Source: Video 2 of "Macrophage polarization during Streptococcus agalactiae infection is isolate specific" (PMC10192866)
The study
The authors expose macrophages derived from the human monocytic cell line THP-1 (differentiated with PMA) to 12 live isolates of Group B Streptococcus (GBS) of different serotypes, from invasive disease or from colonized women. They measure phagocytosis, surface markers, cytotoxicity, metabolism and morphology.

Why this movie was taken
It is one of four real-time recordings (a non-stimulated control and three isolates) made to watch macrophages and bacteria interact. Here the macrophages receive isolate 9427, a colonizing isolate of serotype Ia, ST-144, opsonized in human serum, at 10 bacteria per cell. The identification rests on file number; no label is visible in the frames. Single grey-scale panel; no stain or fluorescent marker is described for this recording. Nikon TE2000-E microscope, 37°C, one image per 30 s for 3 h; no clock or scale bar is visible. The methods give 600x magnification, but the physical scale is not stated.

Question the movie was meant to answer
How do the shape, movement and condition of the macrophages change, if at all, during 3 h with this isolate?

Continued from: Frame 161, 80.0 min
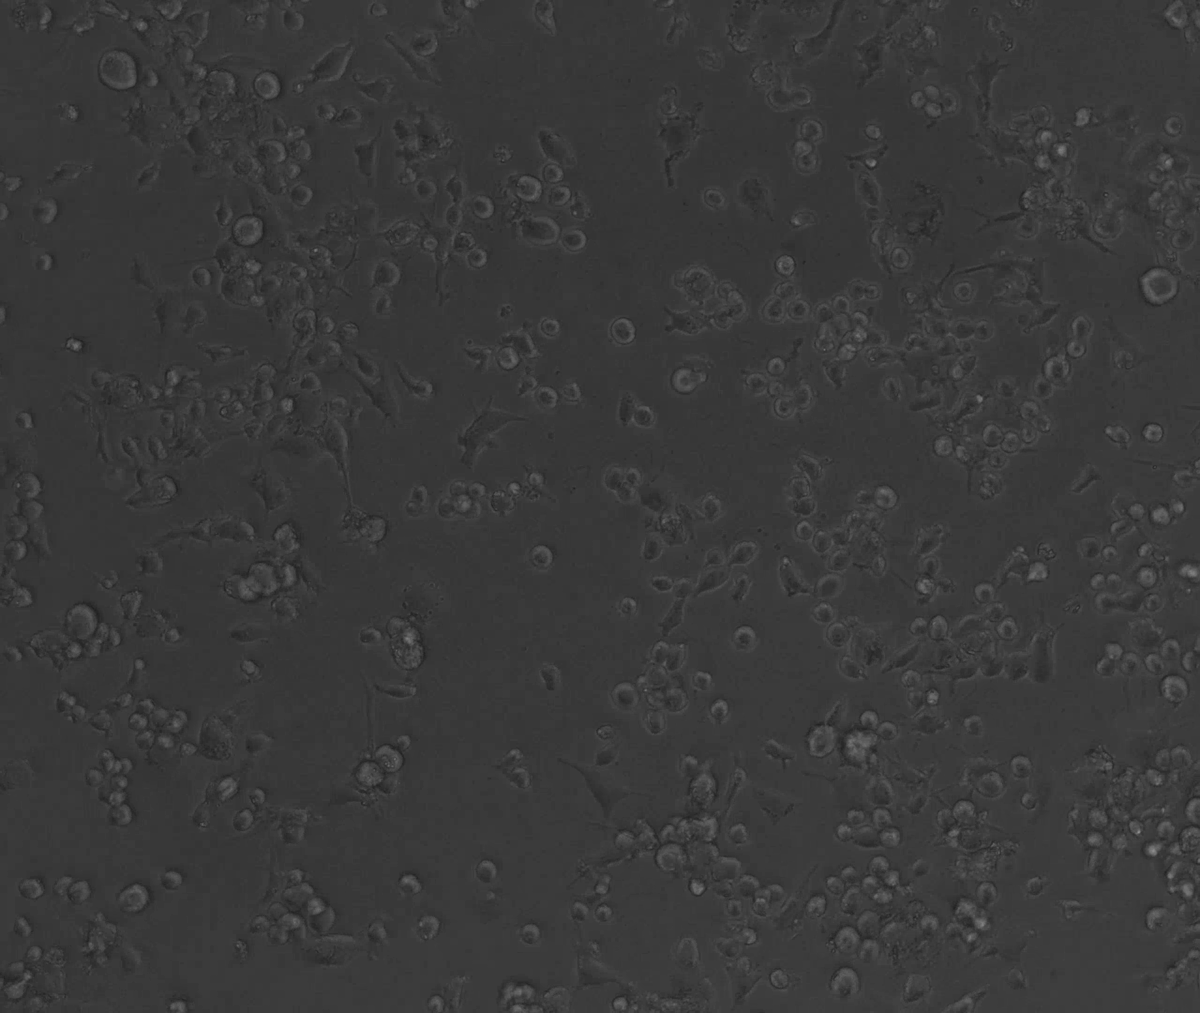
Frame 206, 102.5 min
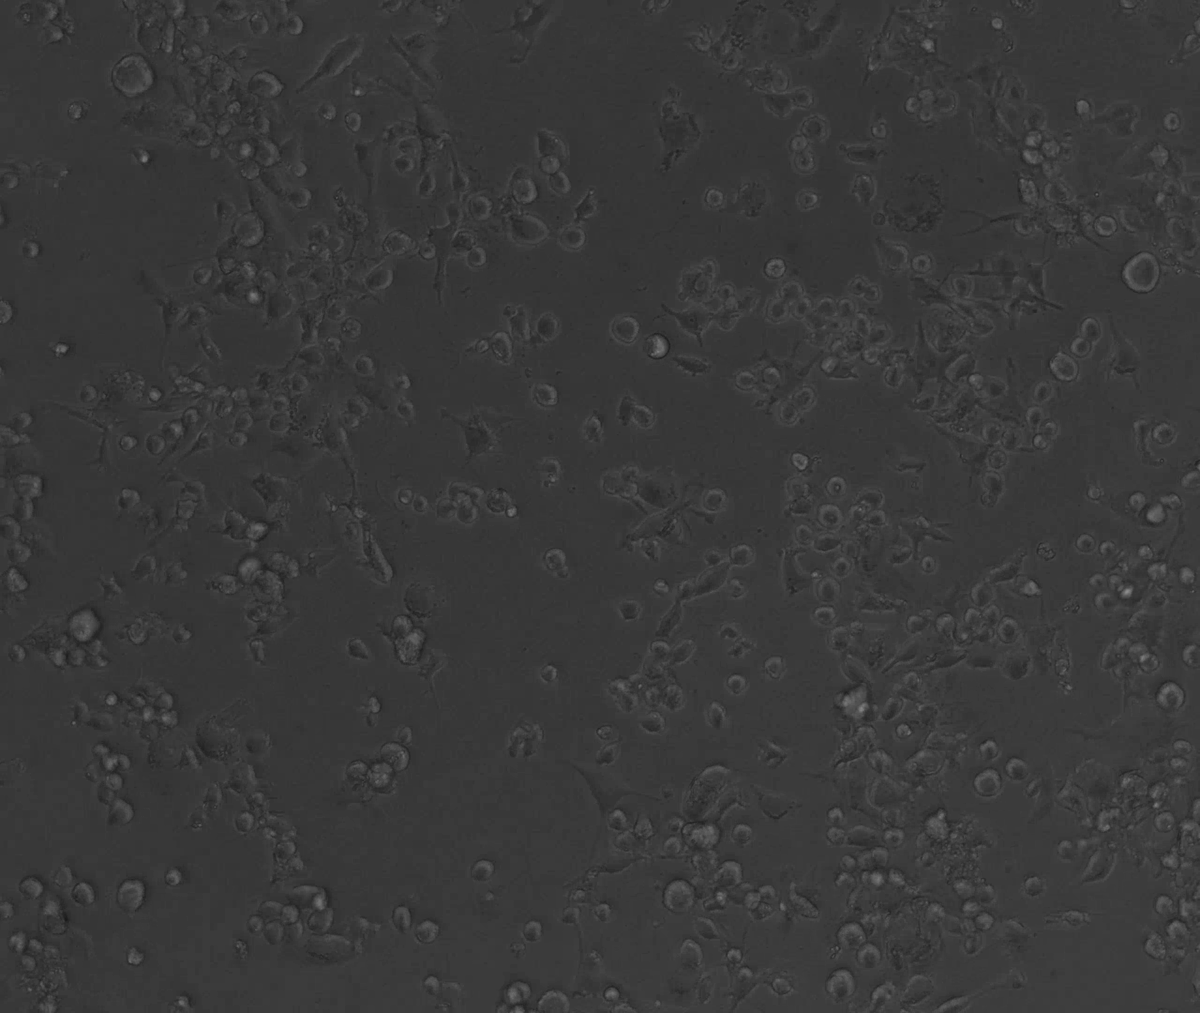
The macrophages in the crowded lower region now contract and flatten side by side. Of two large granular neighbours, one turns lumpy by 87.5 min, rounds up by 91 to 95 min, then becomes lumpy and angular again, which fits cortical contraction with changing adhesion. The other loses its bright, raised body by about 95 min, and thin, ragged material and small rounded bodies occupy the area. It may have spread flat, been covered or broken up; the shape alone cannot decide.

One ragged, granular cell travels. From about 88 min it leaves a group on the right and creeps across the open ground, covering several cell diameters in about 14 min, until it lies as a narrow granular strand beside a slender upright cell at 99 to 102.5 min. The upright cell shrinks as it arrives. This is locomotion by a macrophage that looked damaged, so raggedness alone is a poor sign of death.

Elsewhere, cells remain capable of ordered remodelling. At the right end of the upper chain, cells have drawn out straight processes by about 80 min, and by 102.5 min these cross one another, probably under tension between anchored ends. The granular cell at the end of a long process stretches into a spindle. Many round cells still change little. The granules cannot be assigned to bacteria, so uptake remains unresolved.

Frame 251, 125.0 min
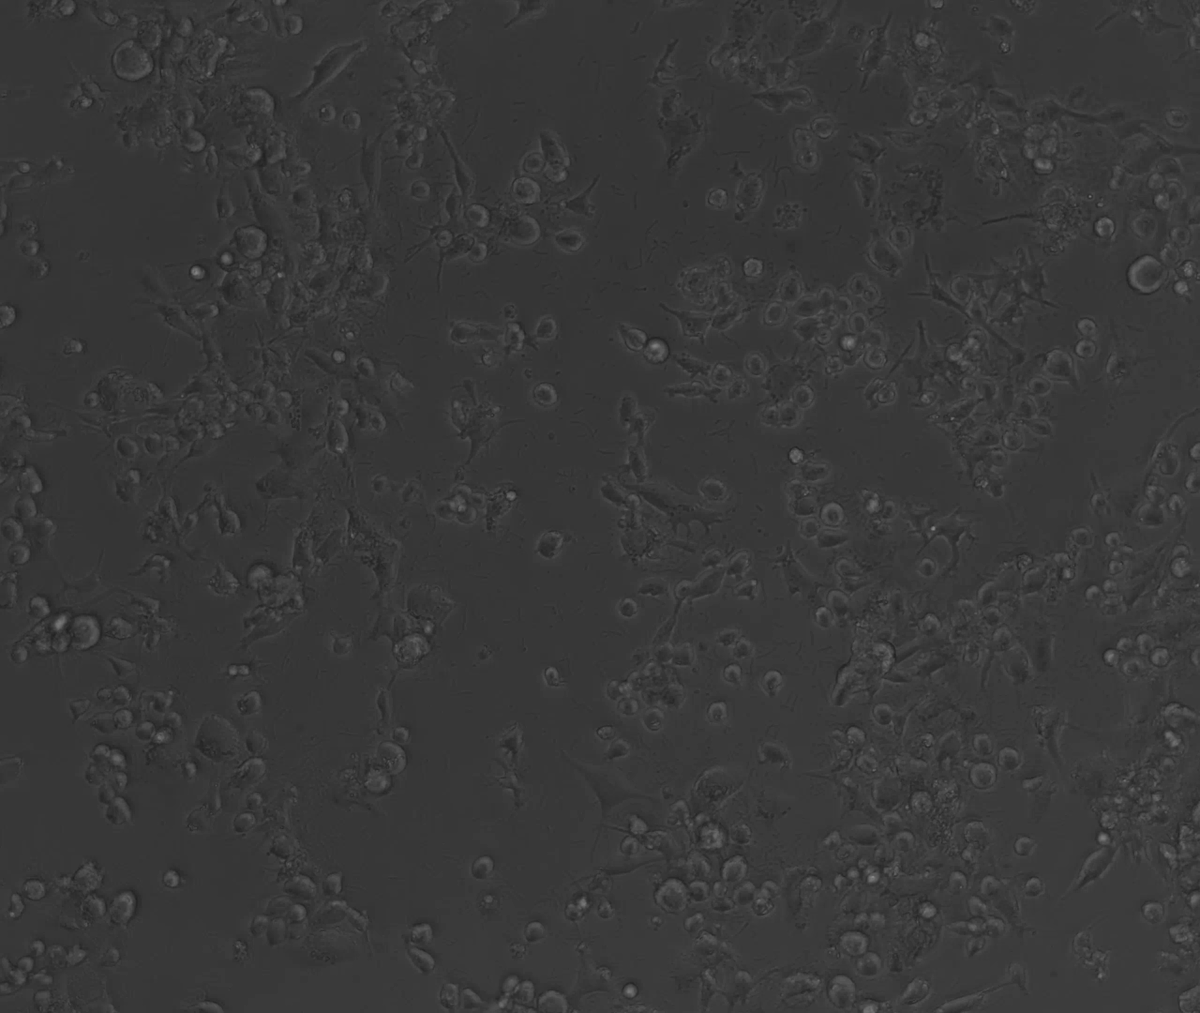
Fine, curved threads now lie scattered in the open ground between the macrophages, each shorter than or about as long as a cell and touching none. Their shape fits chains of streptococci outside the cells, although no label identifies them. They stand out partly because the picture becomes crisper at this time, but the unstimulated culture shows no such threads, so bacteria are the likeliest explanation.

The macrophages are still alternating between raised, contracted states and flat ones, and they can switch within minutes. Along the left edge of the dense right-hand group, a bright, lumpy cell stays raised until 121 min. A second large granular body rises beside it from about 114 min and swells by 121 min. By 125 min the first has lost its bright mass, with a narrow, flatter shape in its place, and the second is dimmer. Renewed adhesion and spreading would explain this; collapse is possible, but no debris burst is resolved.

Just above, a small angular cell extends points, arches, then regains a star shape by 125 min, so actin-driven protrusion still works. Ragged, granular cells look more common, especially in the left-hand clusters. That could mean spreading, vacuolation or injury. Uptake remains unresolved, and I see no widespread lysis.

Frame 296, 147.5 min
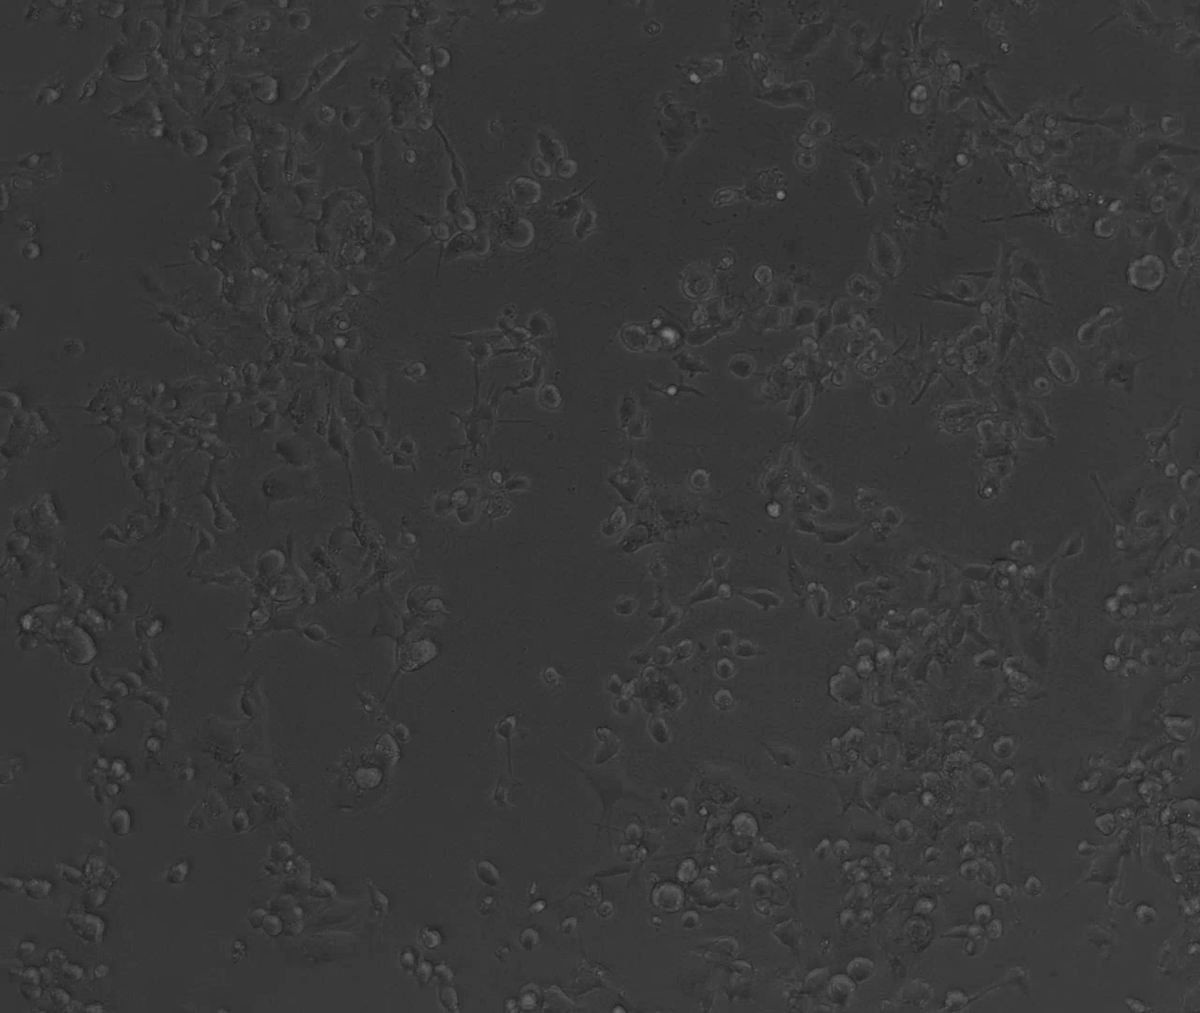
The macrophages are still reversing between raised and flat states, but one cell now shows a more convincing sign of injury. In the open space above the centre, a smooth, bright sphere turns lumpy by 140 min and appears as several separate bright pieces by 144 to 147.5 min. This fits blebbing and fragmentation, as in apoptosis, though vigorous reversible blebbing or detaching neighbours could look similar. GBS toxicity cannot be separated from spontaneous death here.

At the left edge of the dense right-hand group, a bright body enlarges from 129 min into a lobed mass, then resolves into rounded bodies, one large and smooth. This favours renewed contraction and crowding over the collapse I considered earlier.

Other cells keep pulling and reaching. A chain links two right-hand groups from about 132.5 min and parts by 147.5 min, while central cells send thin processes toward the granular cell below, so actin and adhesion still work. Uptake remains unresolved and damage is not spreading.

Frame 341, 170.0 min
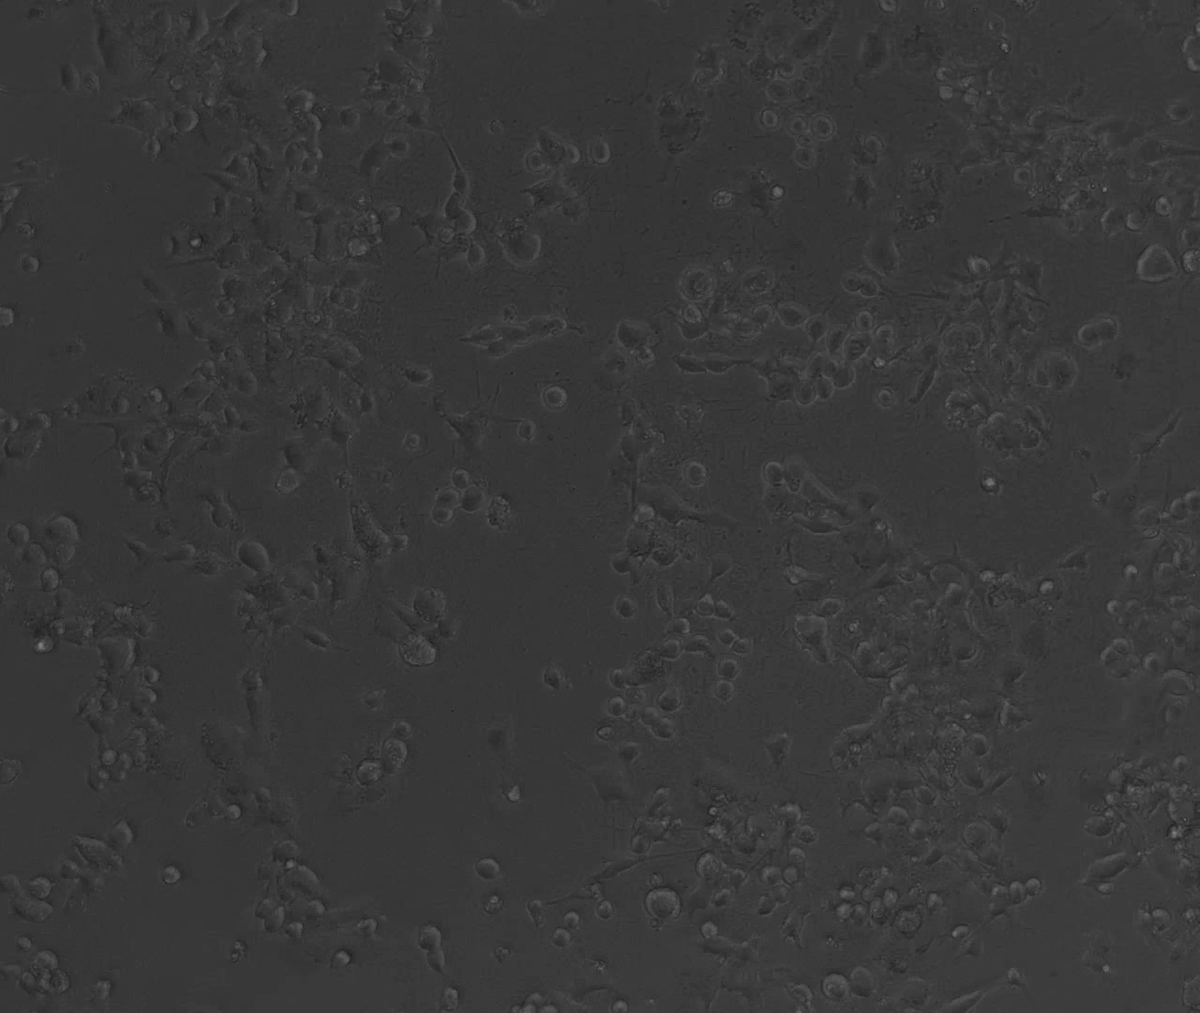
The open ground around the macrophages fills with fine, short threads, while many cells flatten. In the upper central clearing the density of fine dark structures roughly triples between about 145 and 170 min. A cell-free lane lower down stays nearly clear, so a general change of focus does not explain it. The unstimulated culture shows no such rise. GBS chains multiplying outside the macrophages are the likeliest cause, with settling possibly adding to it; engulfed bacteria still cannot be seen.

The macrophages lose part of their bright, raised profile, which fits spreading against the dish. Above the centre, the bright bodies I read as probable fragmentation give way to a large smooth sphere by 155 min, become lobed again, then dim into ordinary cell bodies by 166 to 170 min, which weakens the apoptosis reading. Right of the upper clusters, a bright oval cell flattens into a broad disc by 170 min. At the left edge of the dense right-hand group, a large raised cell becomes angular and creeps toward the upper clusters. The very large cell turns angular again.

Injury is possible in two places. A spindle right of centre, which had formed from a contracted ball after 152 min, becomes a speckled ring between 165 and 170 min, and below the centre a long, thin cell is reduced to a small bright body.

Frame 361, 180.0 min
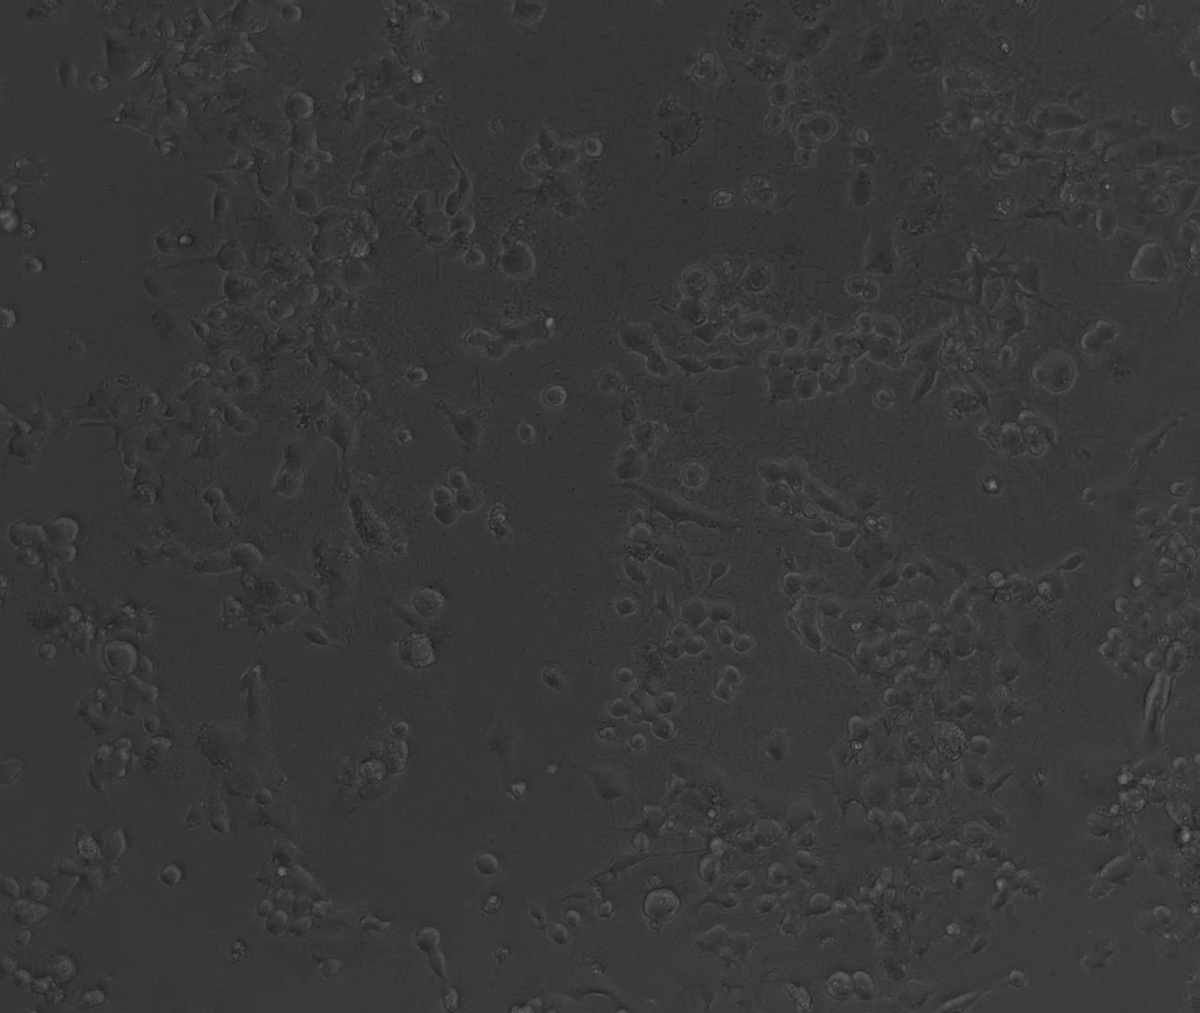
The macrophages end the recording still able to build tension and reshape, in ground now crowded with fine threads. The threads, probably GBS chains, have increased further overall since 170 min and lie between and against the cells, so the macrophages have not cleared the bacteria from the medium. The unstimulated culture stays free of them. How many bacteria were engulfed remains unresolved.

At the right end of the upper chain, cells still span gaps as crossed, straight struts, a pattern that has been present in changing form since about 80 to 100 min, probably because actomyosin tension straightens anchored processes. Just below, large lobed, granular bodies resolve into smaller rounded cells by 180 min, favouring contraction over breakup. Left of the chain's lower neighbours, a broad thin cell becomes a long spindle. The speckled ring right of centre becomes a ragged dark body by 175 min and a small faint remnant by 180 min, so local death is possible there.

Other cells let go: the star-shaped cell left of centre loses its long arms, and another near the top becomes round and granular.

Over 3 h, then, the macrophages show continual, largely reversible remodelling, with fewer raised, bright cells late on, while probable bacteria multiply around them. Possible local injury is seen, but no widespread lysis.

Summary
PMA-differentiated THP-1 macrophages balance actin-driven protrusion and adhesion against myosin contraction, and over 3 h this balance kept shifting. At 0 min most cells were compact and round, amid some spread or spindle-shaped ones. Protrusions formed within 3.5 min. By 27 min strung-out cells in the crowded lower region had pulled back into compact groups, and between 32 and 60 min cells joined a cluster and then drew apart. Between 47 and 54 min a short thread, possibly a bacterial chain, shortened and disappeared beside a macrophage. By 80 min a star-shaped cell had withdrawn arms it had held for tens of minutes. Between 121 and 170 min large bodies rose, became lobed and flattened; apparent fragmentation at 140–147.5 min had largely resolved by 166–170 min. The main late change lay between the cells: fine threads, plain at 125 min, filled much of the open ground after about 145 min. These are probably GBS chains multiplying outside the macrophages. Serum-coated bacteria should engage Fcγ and complement receptors, but uptake and killing were not resolved.

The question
The movie answers this partly. Shape changes clearly: spindles, spread cells and ragged clusters become more common, and the area of bright, raised cell surface falls by about half between 100 and 180 min, whereas in the unstimulated recording it rises slightly. Many cells stay round, however, and individual changes often reverse. Movement is mostly local stretching and retraction without a shared direction, though a few cells travel several diameters, as one ragged cell does at 88–102.5 min. Condition is less certain. Remodelling continues to 180 min, which argues against widespread lysis, but a cell reduced to a small bright body by 170 min and a spindle reduced to a faint remnant by 180 min could be local deaths. In other work a hemolytic serotype Ia strain caused increased lysis of THP-1 macrophages at 5 to 10 bacteria per cell [PMC3617175]. Remodelling and star-shaped cells also occur in the unstimulated culture; the threads do not, and the late flattening is not seen there. One recording of each, without a viability marker, cannot show that isolate 9427 caused the flattening or any death.

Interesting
1. Fine structures in the open ground about double over the field between 100 and 180 min and triple in one clearing between 145 and 170 min, while the unstimulated culture stays clear. The recordings of the other two isolates show a similar late rise. I am fairly sure of the increase and moderately sure these are GBS chains; growth and settling are not separated. Labelled bacteria and colony counts of the medium would decide.

2. A very large cell repeatedly alternates between smooth-round and angular: angular at 60 min, round by 70 and rounder again at 125, angular at 170 and 180 min. It also moves about two of its own diameters over 3 h. I am fairly sure of the shape switches, less of the cause, probably shifts between cortical tension and adhesion. It may be multinucleate. Nuclear staining, live actin imaging and myosin or ROCK inhibition would test this.

3. At 66.5–70 min two rounded cells overlap and a single larger body follows. It could be engulfment of one cell by another, fusion or stacking; confidence is low. Membrane dyes of two colours with z-stacks would tell these apart.

